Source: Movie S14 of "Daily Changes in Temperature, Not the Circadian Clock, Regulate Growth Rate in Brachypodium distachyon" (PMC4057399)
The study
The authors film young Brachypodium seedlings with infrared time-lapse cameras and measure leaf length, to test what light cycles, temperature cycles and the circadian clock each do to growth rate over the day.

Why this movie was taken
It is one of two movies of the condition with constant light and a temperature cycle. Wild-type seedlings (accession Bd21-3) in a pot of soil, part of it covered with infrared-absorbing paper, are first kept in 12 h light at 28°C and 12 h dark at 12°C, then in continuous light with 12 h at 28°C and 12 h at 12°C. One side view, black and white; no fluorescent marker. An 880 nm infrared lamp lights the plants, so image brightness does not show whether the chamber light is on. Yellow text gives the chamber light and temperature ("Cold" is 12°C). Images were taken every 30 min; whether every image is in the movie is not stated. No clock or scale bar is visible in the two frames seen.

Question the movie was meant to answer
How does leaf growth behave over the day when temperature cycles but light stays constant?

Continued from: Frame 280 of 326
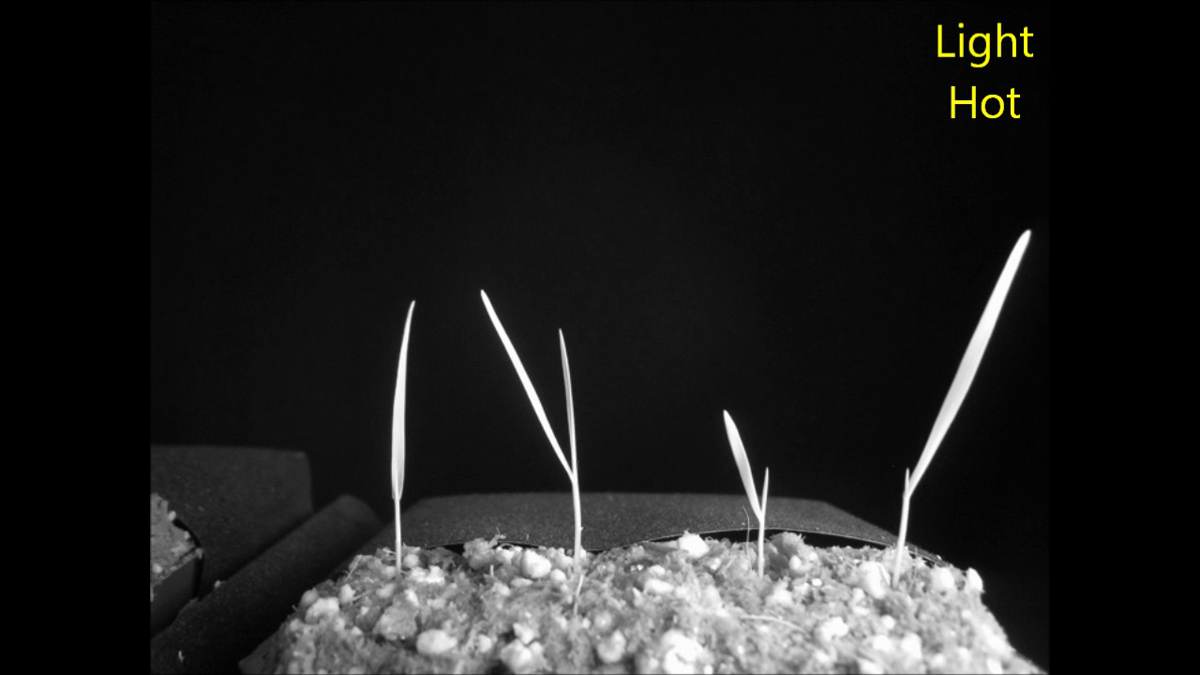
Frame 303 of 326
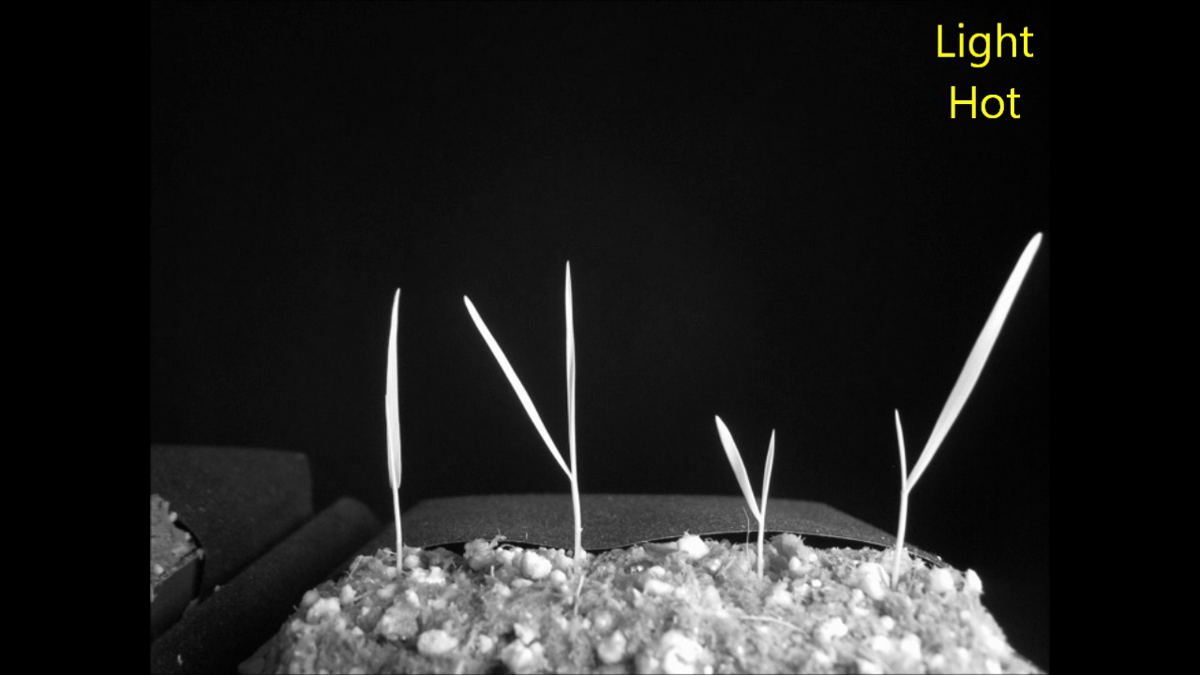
The young second leaves resume fast growth in the third warming with unchanged light, completing another reversal of the temperature brake. The middle shoot's second leaf gains about 30% in height above the soil, roughly four times its gain in the preceding cold, and overtakes the first leaf. Its growth is already fast within four frames and stays nearly even, as expected if 28°C directly releases cell expansion in its basal growth zone. The second leaf beside the bent strand gains about a third and the right-edge one about half. A clock timed to dawn is still not excluded.

The three opened first leaves show almost no lengthening despite the warmth, so their growth zones have probably matured. The left-edge first leaf is the exception: it still gains about 4%, mostly because its sheath lengthens and lifts the blade, as expected if the sheath is the last part of a grass leaf to stop growing. The middle blade swings outward mostly in the first few frames, then slows, which supports an early response to warming at the blade-sheath joint, though transpiration or airflow could contribute. Late on, a small step appears along the left-edge blade, perhaps its second leaf emerging.

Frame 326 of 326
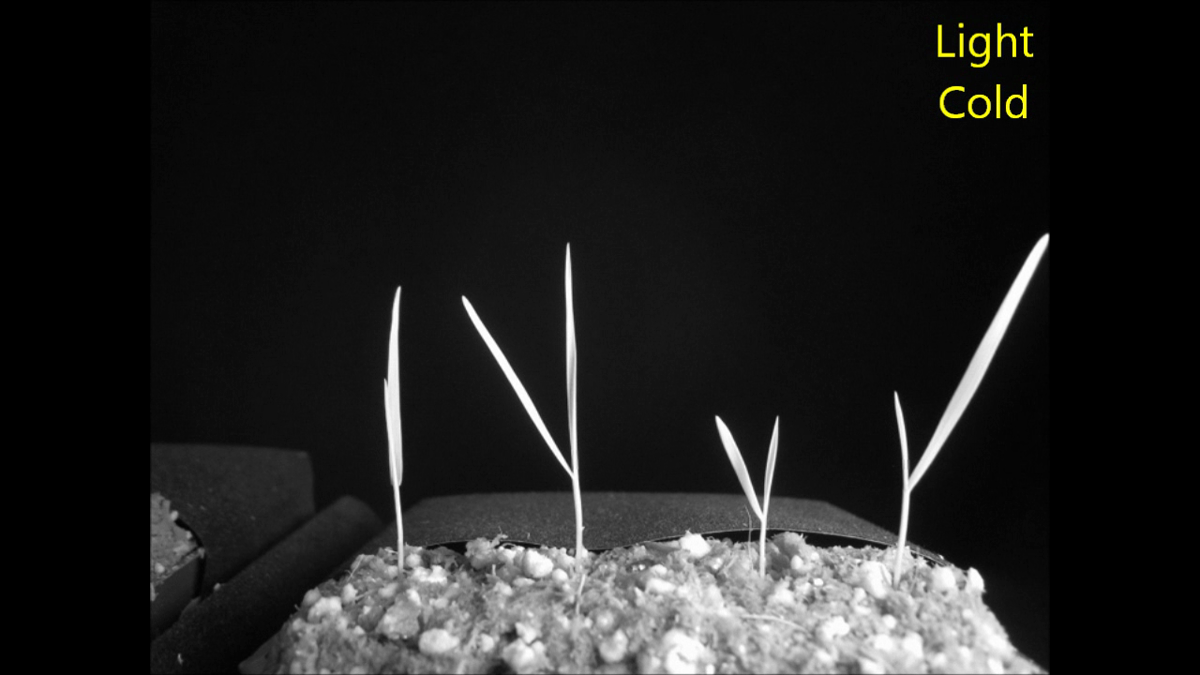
The young second leaves slow again in the fourth lit cold, so the temperature brake recurs in every cold phase of constant light. The middle shoot's second leaf gains only about 5% in height above the soil, against about 30% in the preceding warmth; those of the two shoots to its right gain about 8 to 9%, against a third to a half. The rate is already low within four frames and stays nearly even, with no clear rise before the movie ends.

On the left-edge shoot, the small step becomes a separate pointed tip and keeps rising, confirming a second leaf. Its first leaf, which was still lengthening through its sheath in the warmth, has stopped, and the other first leaves show no measurable lengthening, as expected of mature leaves, though the right-edge and middle blades still open slightly.

Direct cooling of cell expansion in the basal growth zones best explains this rhythm. With temperature always switching at its usual hours, a clock contribution is not excluded by this movie alone; that would need constant temperature or shifted switches.

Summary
The seedlings lengthen from basal growth zones, where temperature repeatedly reset cell expansion. Every condition lasts exactly 24 frames, so all 30 min images were kept. Four coleoptile tips appeared between soil grains in the first warm day (by frame 12, about 6 h), nearly stopped in the first cold, dark night (16-39), and rose clear of the soil in the next warm day. On the middle shoot the coleoptile probably stopped at about frame 60 and the first leaf slid out of it. First leaves then slowed without stopping in two more cold, dark nights (64-87 and 112-135) and recovered within about four frames of warming.

From frame 160 (80 h) temperature fell while the light stayed on, and growth slowed in all four cold phases and sped up in all three warm phases among leaves still elongating. Direct effects of temperature on metabolism and wall loosening probably explain this, though neither was measured.

Meanwhile growth passed to younger leaves. First leaves gained about 20-27% in frames 184-207, 5-11% in frames 232-255, and about 1% or less in frames 280-303, except the left-edge one, which gained 4% mainly through its sheath. The first second leaf showed at about frame 204 (102 h), and second leaves took over the temperature response while first blades swung outward on three shoots.

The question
In constant light, leaf growth stays rhythmic: fast at 28°C and slow at 12°C, with changes soon after each switch and nearly even rates between. The middle shoot gained about 6% in the cold of frames 160-183, then about 20% in warmth (184-207). Its second leaf gained about 40% in warmth (232-255), 8% in cold (256-279), 28% in warmth (280-303) and 5% in cold (303-326). The middle first leaf added the same length in lit cold (160-183) as in dark cold (112-135), so darkness is not needed for slow growth, nor lights-on for recovery.

This movie alone cannot exclude a clock, because temperature always switched at its usual hours, although no anticipation was visible. Two sibling movies argue against a clock as the main driver. In constant light at 28°C (Movie S4), a young second leaf grew at least as much in the usual night as in the neighbouring usual days. With inverted cycles (Movie S17), leaves still elongating grew about three to five times more in dark heat at the usual night than in lit cold at the usual day.

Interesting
1. The second leaf's warm gain is about four times its cold gain in absolute height. That corresponds to a Q10 near 2.3-2.6, typical of metabolic processes, so temperature could act without a dedicated growth switch. In other grasses, leaf growth follows temperature within minutes and is probably not limited by sugar supply in the cold (PMC4783369). Confidence is moderate, because tissue temperature is unknown and two temperatures cannot define a curve. Testing several temperatures with a thermocouple at the leaf base would help.

2. First leaves lose their warm response as second leaves accelerate (frames 232-303). The decline is fairly certain; maturation of the basal zone is probable, and competition for sugar is possible. Kinematic measurements of division and cell length, plus removal of the second leaf, would separate these.

3. First blades keep opening in cold (256-279), and the middle blade swings most just after warming (280-303). Movement at the blade-sheath joint may be controlled separately from elongation, through uneven cell expansion or turgor. I am confident of the movement but not its cause. Filming the joint closely while warming it and the leaf base separately, and varying humidity, would test this.

